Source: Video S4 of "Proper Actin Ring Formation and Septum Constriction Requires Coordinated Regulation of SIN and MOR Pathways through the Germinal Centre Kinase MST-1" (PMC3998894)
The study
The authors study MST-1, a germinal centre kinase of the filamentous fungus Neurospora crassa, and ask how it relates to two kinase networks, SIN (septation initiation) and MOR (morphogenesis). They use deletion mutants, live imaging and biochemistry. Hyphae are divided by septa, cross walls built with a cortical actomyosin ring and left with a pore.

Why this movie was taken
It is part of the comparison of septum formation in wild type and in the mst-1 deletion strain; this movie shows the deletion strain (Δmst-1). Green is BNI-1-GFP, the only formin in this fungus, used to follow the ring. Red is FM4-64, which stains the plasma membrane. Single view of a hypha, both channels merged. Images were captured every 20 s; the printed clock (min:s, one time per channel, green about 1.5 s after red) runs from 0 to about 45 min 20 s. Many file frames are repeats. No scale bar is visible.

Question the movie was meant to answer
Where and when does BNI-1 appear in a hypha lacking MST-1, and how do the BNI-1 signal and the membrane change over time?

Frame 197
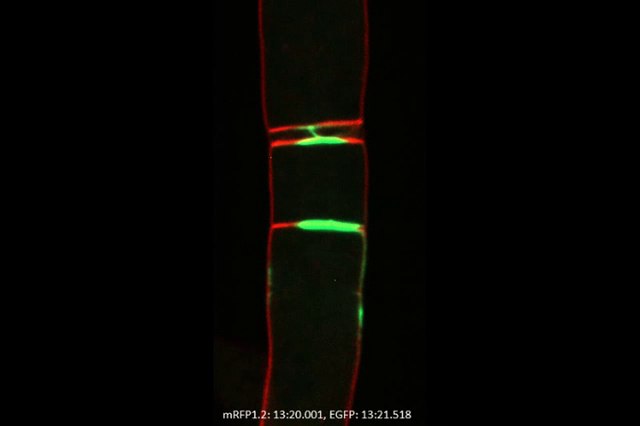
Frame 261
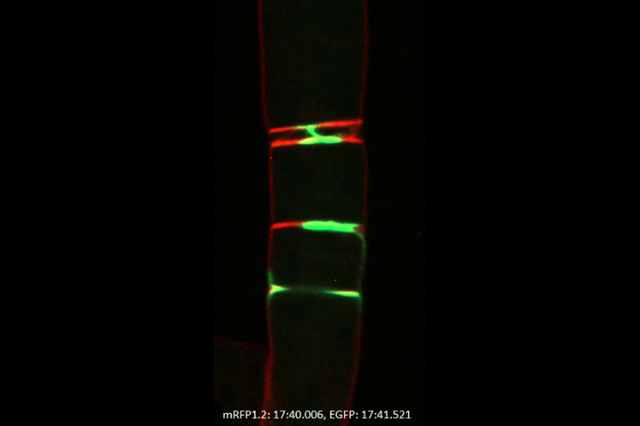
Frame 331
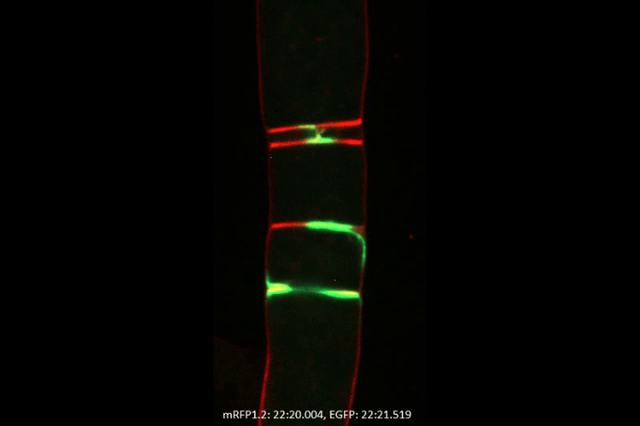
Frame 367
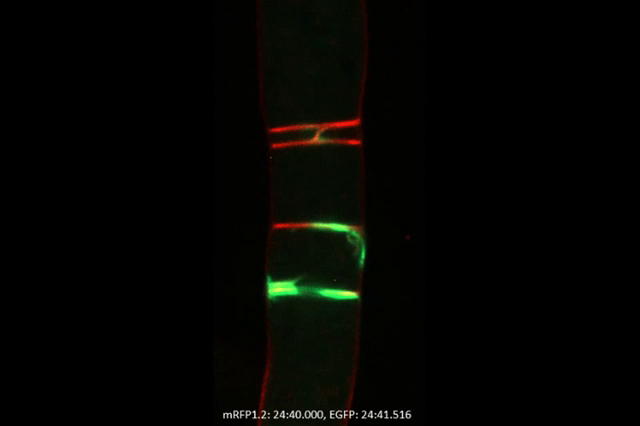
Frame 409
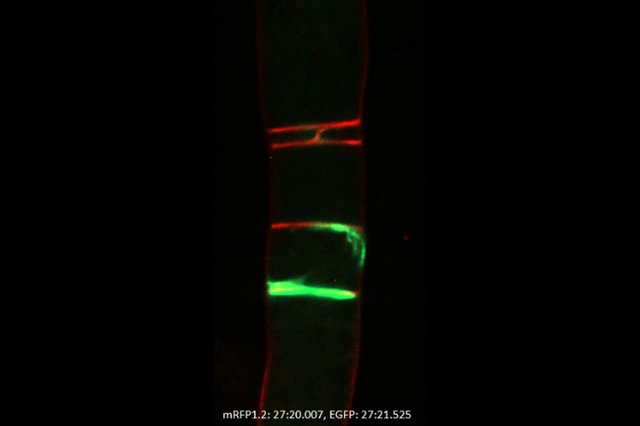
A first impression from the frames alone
A bridge joins two neighbouring septa, first as a BNI-1 strand and later as an FM4-64 strand sloping the other way. Seen: a BNI-1 strand leaves the closed upper septum from about 9:20, reaches the second septum by about 10:40 and thickens. After the focus shift at 22:20, an FM4-64 strand links the same two plates with the opposite slope. It persists to 45:20 with little BNI-1. Known: wild-type septa are separate flat plates, and open actin spirals are described in this strain. Inference: a spiral array may have built a membrane ramp between two plates. A helical ramp cut on either side of its axis would reverse slope, so a small focus shift could explain the flip. Both plates look continuous across the hypha, so a simple single spiral is not a full explanation; a fused fold or tube is also possible. If wall lines it, the space between the septa would have an unusual topology.

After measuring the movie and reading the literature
Two neighbouring cross walls joined by membrane bridge
In one fungal hypha lacking the kinase MST-1, one pair of closely spaced cross walls looks joined near the centre by a membrane link, after the ring protein BNI-1 had spanned the same gap as the second wall closed; this is probably a small version of the spiral cross walls already reported for this mutant.

This is one septal pair in one Δmst-1 hypha. No z-stack, wall stain or wild-type close pair exists to test its 3D shape or its cause.

What is seen is solid. The upper septum closes in this plane by frame 77, the lower between frames 137 and 151. As the lower one closes, a BNI-1 strand appears across the gap, first above baseline at frame 121 (8:20) and clear by 147. BNI-1 on the closed upper septum had been fading and rises again with the strand, as if the two rings shared material. From 22:20 a sharp FM4-64 strand with opposite tilt joins the plates to the end (-0.55±0.12 against +1.03±0.12).

The reader's sequence needs correction. At the focus step both arms are visible in 6 of 6 images: a Y, so a second arm came into view and one strand did not flip. A weak red strand already lies on the BNI-1 path in 9 of 9 images of frames 141-181, with none on shifted paths and more than bleed predicts. This is only suggestive: it is absent in frames 117-139, and in frames 185-329 red there is at or below bleed.

Membrane haze in the right half of the gap rises from about frame 91 and spreads inward, while control strips outside the gap stay flat. That is what a partition growing in from the wall would look like, but linking haze, strand and late membrane into one sheet is inference.

The strain is known to build related structures. Fig 3B shows wall sheets edged by BNI-1 linking successive turns, and Video S7 has oblique sheets with a Y-shaped actin junction, in 1 of 5 movies opened; the other four show single septa and are no test. I favour a branched or part-spiral ring whose connecting segment ingressed (about 0.6), over a tubule or fold between separate septa (0.2) or a BNI-1 cable with unrelated membrane (0.12). A pure helical ramp is not established: both plates look complete, and the late tilt does not track an indirect focus measure after removing time and intensity.

The paper reports closely spaced septa, spirals and BNI-1 on spirals, and cites this movie for septa and/or spirals, but does not describe this bridge. Nearest elsewhere is the Sordaria homologue mutant with abnormal septal bundles. What is left as new is a single time-resolved case of a known defect, hinting that a linking segment can constrict although open spirals were said not to.

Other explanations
(A) Membrane tubule, fold or plug between two otherwise separate septa, coated with BNI-1 (about 0.2). For: narrow, near both closure points, long-lived. Against: gap haze appears at the wall side first; not needed for the oblique sheets of Video S7.
(B) BNI-1/actin cable between the closing pores, with a separate membrane nearby (about 0.12). For: opposite tilt, separate arms at about 316 and 321; red on the green path near bleed in frames 185-329. Against: shared stem; early red excess in 9 of 9 images.
(C) Projection, out-of-focus tilt, bleed or codec (about 0.06). For: compressed merged RGB, saturation, focus steps. Against: sharp late strand in 70 unique images when green is weak; flat control strips.
(D) Real reversal of one strand (about 0.02). Against: both arms coexist, 6 of 6 images, at a focus step.
A helical ramp cut on either side of its axis is one geometry of the main explanation; it stays untested.

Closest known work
Nearest: PMC3998894 (source; passages and figures opened): same strain; Fig 3B shows continuous wall sheets edged by BNI-1. New here: only the time course of one bridge joining two complete-looking plates. PMC4587736 (opened, passages): deletion of the Sordaria homologue Smkin24 gives closely packed septal bundles of abnormal shape; no bridge or time course in the passages read. PMC4011870 (opened, passages): wild-type Neurospora helicoid actin tangle coalesces into one ring; no joined plates in the passages read. PMC8262875 (opened, passages): SmKIN3 phospho-mutants make double to quintuple septa; no bridge mentioned there. PMC3804505 (opened): no match for spiral, helic, aberrant or closely spaced. Title/abstract searches (22-24, 29-32, 36) found no joined septa; absence there is weak evidence.

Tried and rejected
Late red tilt against hyphal width as a stand-in for depth: raw rho 0.82, but 0.04 after removing time and intensity, -0.17 on first differences; not evidence for a helix. Membrane preceding BNI-1 at the axis: 0 of 5 images in frames 117-139, rejected. Membrane along the BNI-1 strand in frames 185-329: at or below bleed, not claimed. Bleed as the sole source of red in frames 141-181: predicts 4-6, seen 13.9. Slopes before frame 117 are noise (SD 0.64). Left-side gap red lies between converging plates and is already 17-24 early on; not used.

